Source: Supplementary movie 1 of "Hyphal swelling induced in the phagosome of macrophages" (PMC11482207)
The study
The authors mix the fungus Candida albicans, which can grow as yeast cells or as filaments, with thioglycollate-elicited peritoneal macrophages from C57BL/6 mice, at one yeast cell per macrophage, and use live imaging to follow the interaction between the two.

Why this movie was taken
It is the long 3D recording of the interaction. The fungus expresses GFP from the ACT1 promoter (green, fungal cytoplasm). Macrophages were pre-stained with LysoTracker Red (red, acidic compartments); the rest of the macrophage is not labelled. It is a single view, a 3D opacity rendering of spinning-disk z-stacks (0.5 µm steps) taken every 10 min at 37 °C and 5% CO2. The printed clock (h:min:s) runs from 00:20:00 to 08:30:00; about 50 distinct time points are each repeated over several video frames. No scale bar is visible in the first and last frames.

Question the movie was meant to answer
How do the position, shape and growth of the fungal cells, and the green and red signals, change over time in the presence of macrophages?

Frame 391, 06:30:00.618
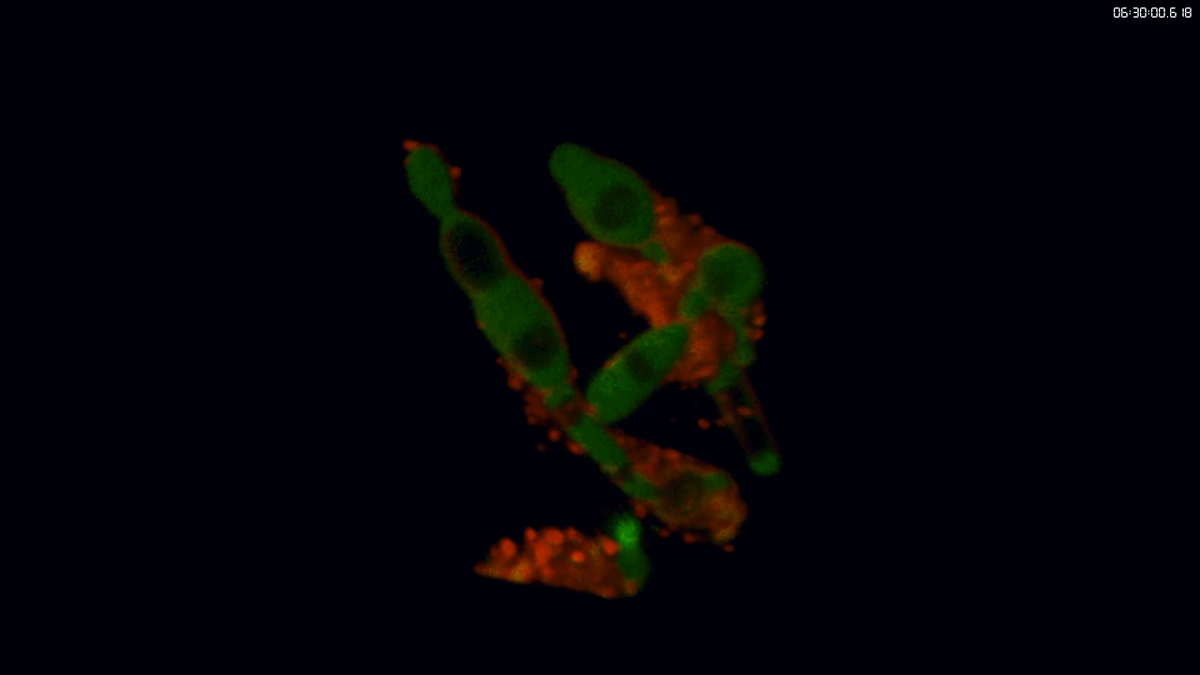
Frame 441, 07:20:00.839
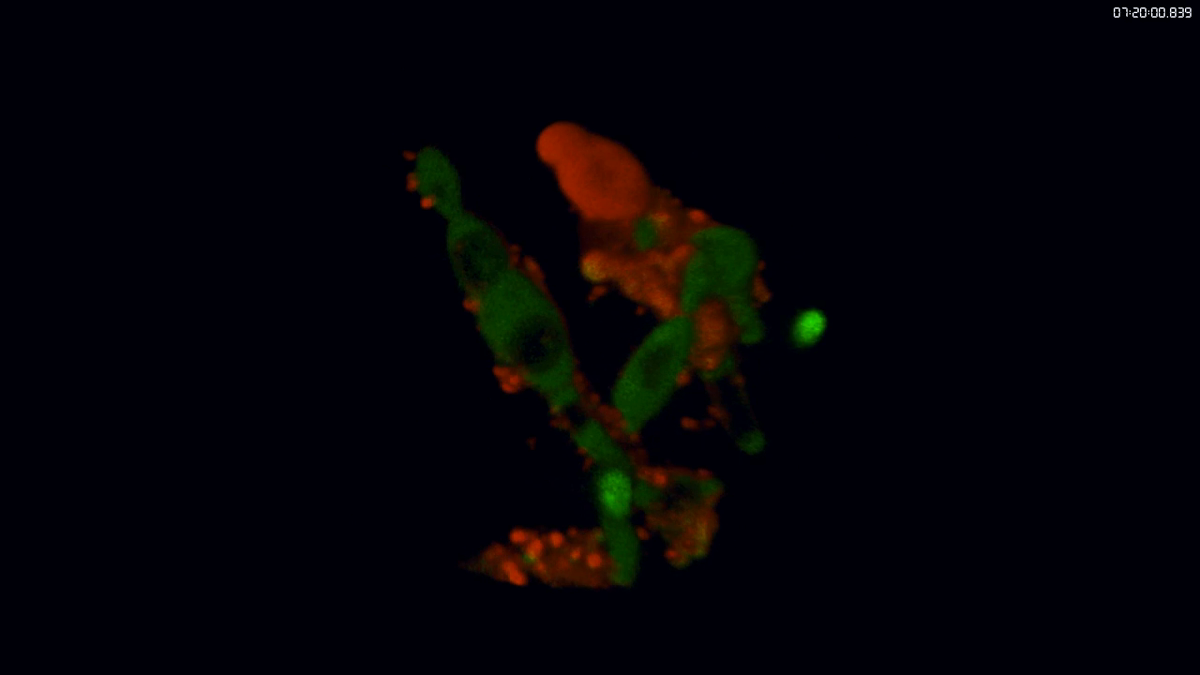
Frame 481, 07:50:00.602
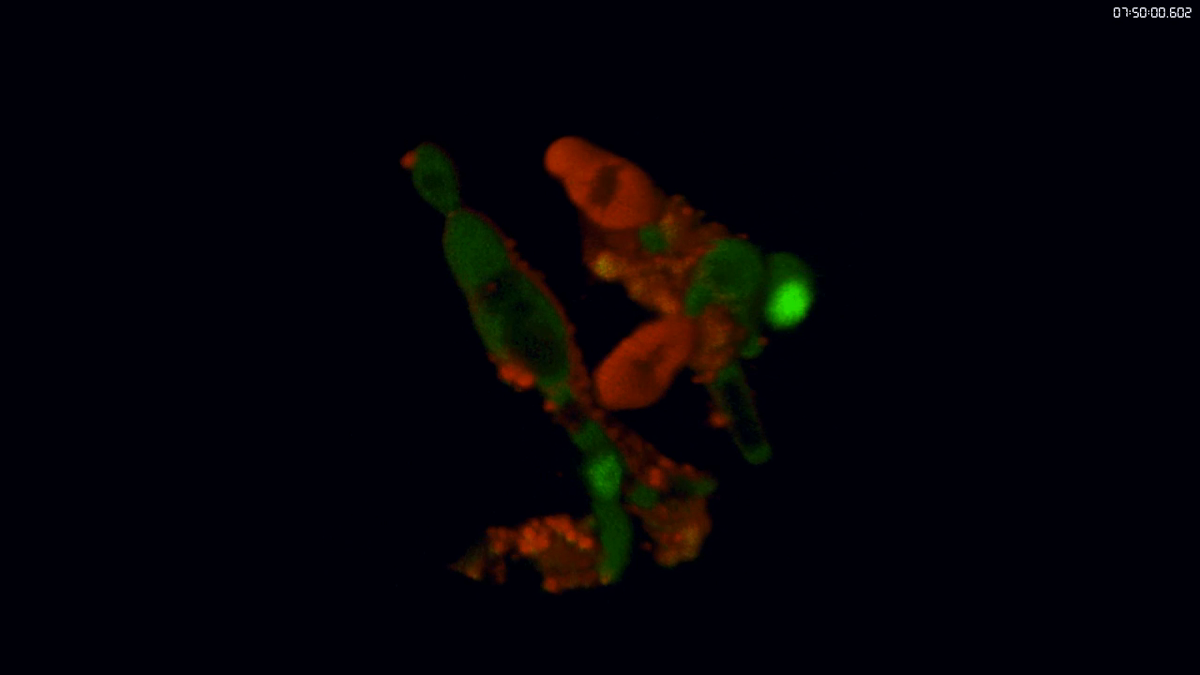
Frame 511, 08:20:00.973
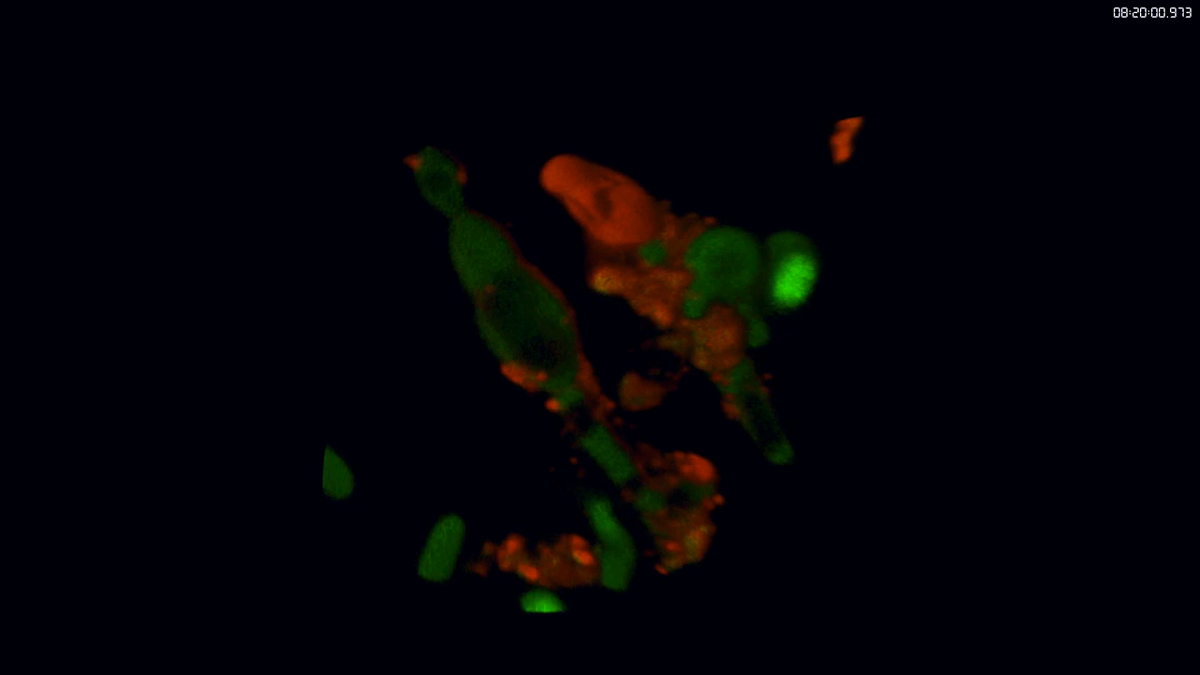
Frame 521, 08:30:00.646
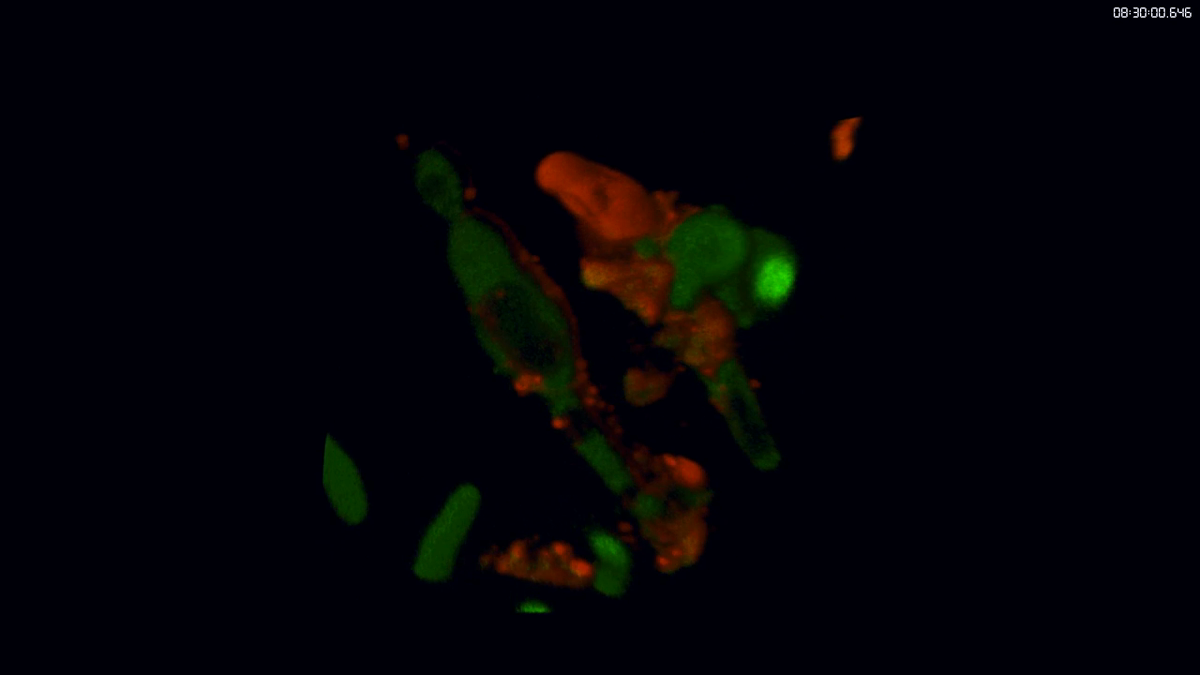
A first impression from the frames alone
A second compartment repeats the GFP-to-LysoTracker switch about 50 min later, with GFP patches outside its tip. Seen: GFP is normal at 07:20, dim and patchy at 07:30 with small GFP patches beyond the tip, and the compartment is LysoTracker-filled at 07:40. Inference: the same sequence recurs, and the external patches fit leakage of cytoplasm, which simple quenching would not give. A stereotyped two-step death would allow failures to be timed from these two dyes alone.

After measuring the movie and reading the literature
Fungal compartments lose green before filling with red
In 2 of 2 fungal compartments seen to die inside one macrophage, most of the green cell content faded one 10-minute frame before the red dye filled the compartment, but spilling of the content outside could not be shown.

The test that mattered for the proposed mechanism came out against it or marginal, so that comes first. The reader proposed that green patches outside the tip are leaked cytoplasm. I moved each earlier outline by the macrophage's own shift and counted green beyond all earlier green. At 07:30 this gave 317 px, inside the range of ordinary frame pairs (21-645). For the earlier event at 06:40 it gave 474 px against 49-449, and 140 against at most 79 with a wider margin. A different alignment gave an excess for 07:30 (132 against 0-50) but none for 06:40 (125 against 0-200). The bright mass at 06:40 that looks like a spill mostly lies within the compartment's former outline. The patch box at 07:30 already held 592 green pixels at 07:20. Leakage is possible, not shown.

The repeated switch itself is real. In 2 of 2 compartments that fill with red, belonging to one fungus in one macrophage, green fell first and red filled by the next image. Second compartment: green 226,412, 76,982, 10,485 and strongly red pixels 26, 52, 3,494 at 07:20, 07:30 and 07:40. First compartment: green 334,675, 220,196, 51,635 and red 1,270, 681, 4,685 at 06:30, 06:40 and 06:50. The onsets are 50 min apart. The left filament and mother cell hardly changed at 07:30, which excludes a general focus shift, although the thin hollow filament loses part of its outline in both event images.

The order has limits. There is one image per event at 10-min sampling. Faint red inside the second compartment had already doubled at 07:30, 8.7 to 18.9, while in the first it did not rise, 11.3 to 9.4. A red rim round the vacuole is visible in both intermediate images, but opaque green could have hidden it before. Dye entry may therefore begin with the green loss and finish later. Two compartments of one fungus do not establish a stereotyped clock.

The source paper shows this movie in Fig 1C and marks the first compartment; the second is visibly red in its 7h50 panel but is not mentioned. It states that dye entry and green loss always occur concomitantly and uses dye as a death proxy. What remains beyond it is the one-frame order in 2 of 2 events. Compartment lysis with release of content is known in hyphae under drugs. Cause and route of green loss are untested; raw stacks, a wall stain and faster imaging would decide.

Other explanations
1) Z-shift, drift or display change: about 3%; neighbours steady and red filling follows. The thin hollow filament does lose part of its outline at 06:40 and 07:30, the two event images, so local clipping of thin objects is not fully excluded.
2) Loss of GFP fluorescence in place (acid quenching or breakdown) without leakage: about 40%; cannot be separated now that the outside excess is within or near the ordinary range.
3) Leak into the space around the fungus: about 35%; for it, a patch at 07:30 with little red, and a small excess at 06:40 beyond 10 px (140 against at most 79).
4) Patch is the compartment's own drawn-out tip or basal cytoplasm after movement: about 40% for event 2 and 60% for event 1; for it, 592 GFP px in the same box at 07:20 and the registered outlines.
5) GFP loss and dye entry start together, with red filling merely slower: about 35%; for it, red doubled inside compartment 2 at 07:30 and a red rim round the vacuole in both intermediate images; opaque green could have hidden that rim earlier.
(2-4 explain different parts and overlap.)

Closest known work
PMC11482207 (source, opened) is nearest: same switch, scored per compartment as death. What is left as new: in 2 of 2 events here green falls one frame before red fills, where the paper says concomitant.
PMC12884456 (opened passages): drug-treated hyphae, compartment lysis, extracellular post-lytic signal, vacuole lysis then cytosolic signal loss; no macrophage.
PMC6078979 (opened passages): Aspergillus compartments expel cytoplasm under azole; no phagocyte.
PMC6230929 (opened passages): photo-oxidised yeast, dye enters (258 s) before content is expelled (318 s).
PMC5333355 (opened passages): C. albicans with PuroA, vacuole enlargement then propidium iodide entry.
PMC8053999 (opened passages): macrophages fold and break hyphae at septa. PMC6134096 (opened passages): hyphal growth damages phagosome membranes. Neither, in passages read, reports this order.

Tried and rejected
My first version claimed leakage at about 80% for event 1; the controls in checks did not support it, and it is withdrawn. Counts of GFP outside outlines in a check (939 and 754 px) had no null and are not used. A check's post-event outline for event 1 was far too small (1,279 px). With holes filled (6,093 and 6,669 px), GFP outside before- and after-outlines and old GFP was 503 px (event 1) and 331 px (event 2), unregistered, 28-29% of it overlapping red, so not decisive. Some null pairs have poor registration (e.g. 405->415), which inflates the null. ROI statistic in a check missed the compartment; checks were mis-cropped. Fixed boxes on the hollow filament and left mother cell catch neighbours; they show no abrupt red filling, only slow or irregular GFP change, so dimming is not always followed by filling. The dim-red wedge after event 1 is not taken as evidence: some red already lay between compartment and macrophage at 06:20. Ten title/abstract searches found no earlier report of the order inside a macrophage.

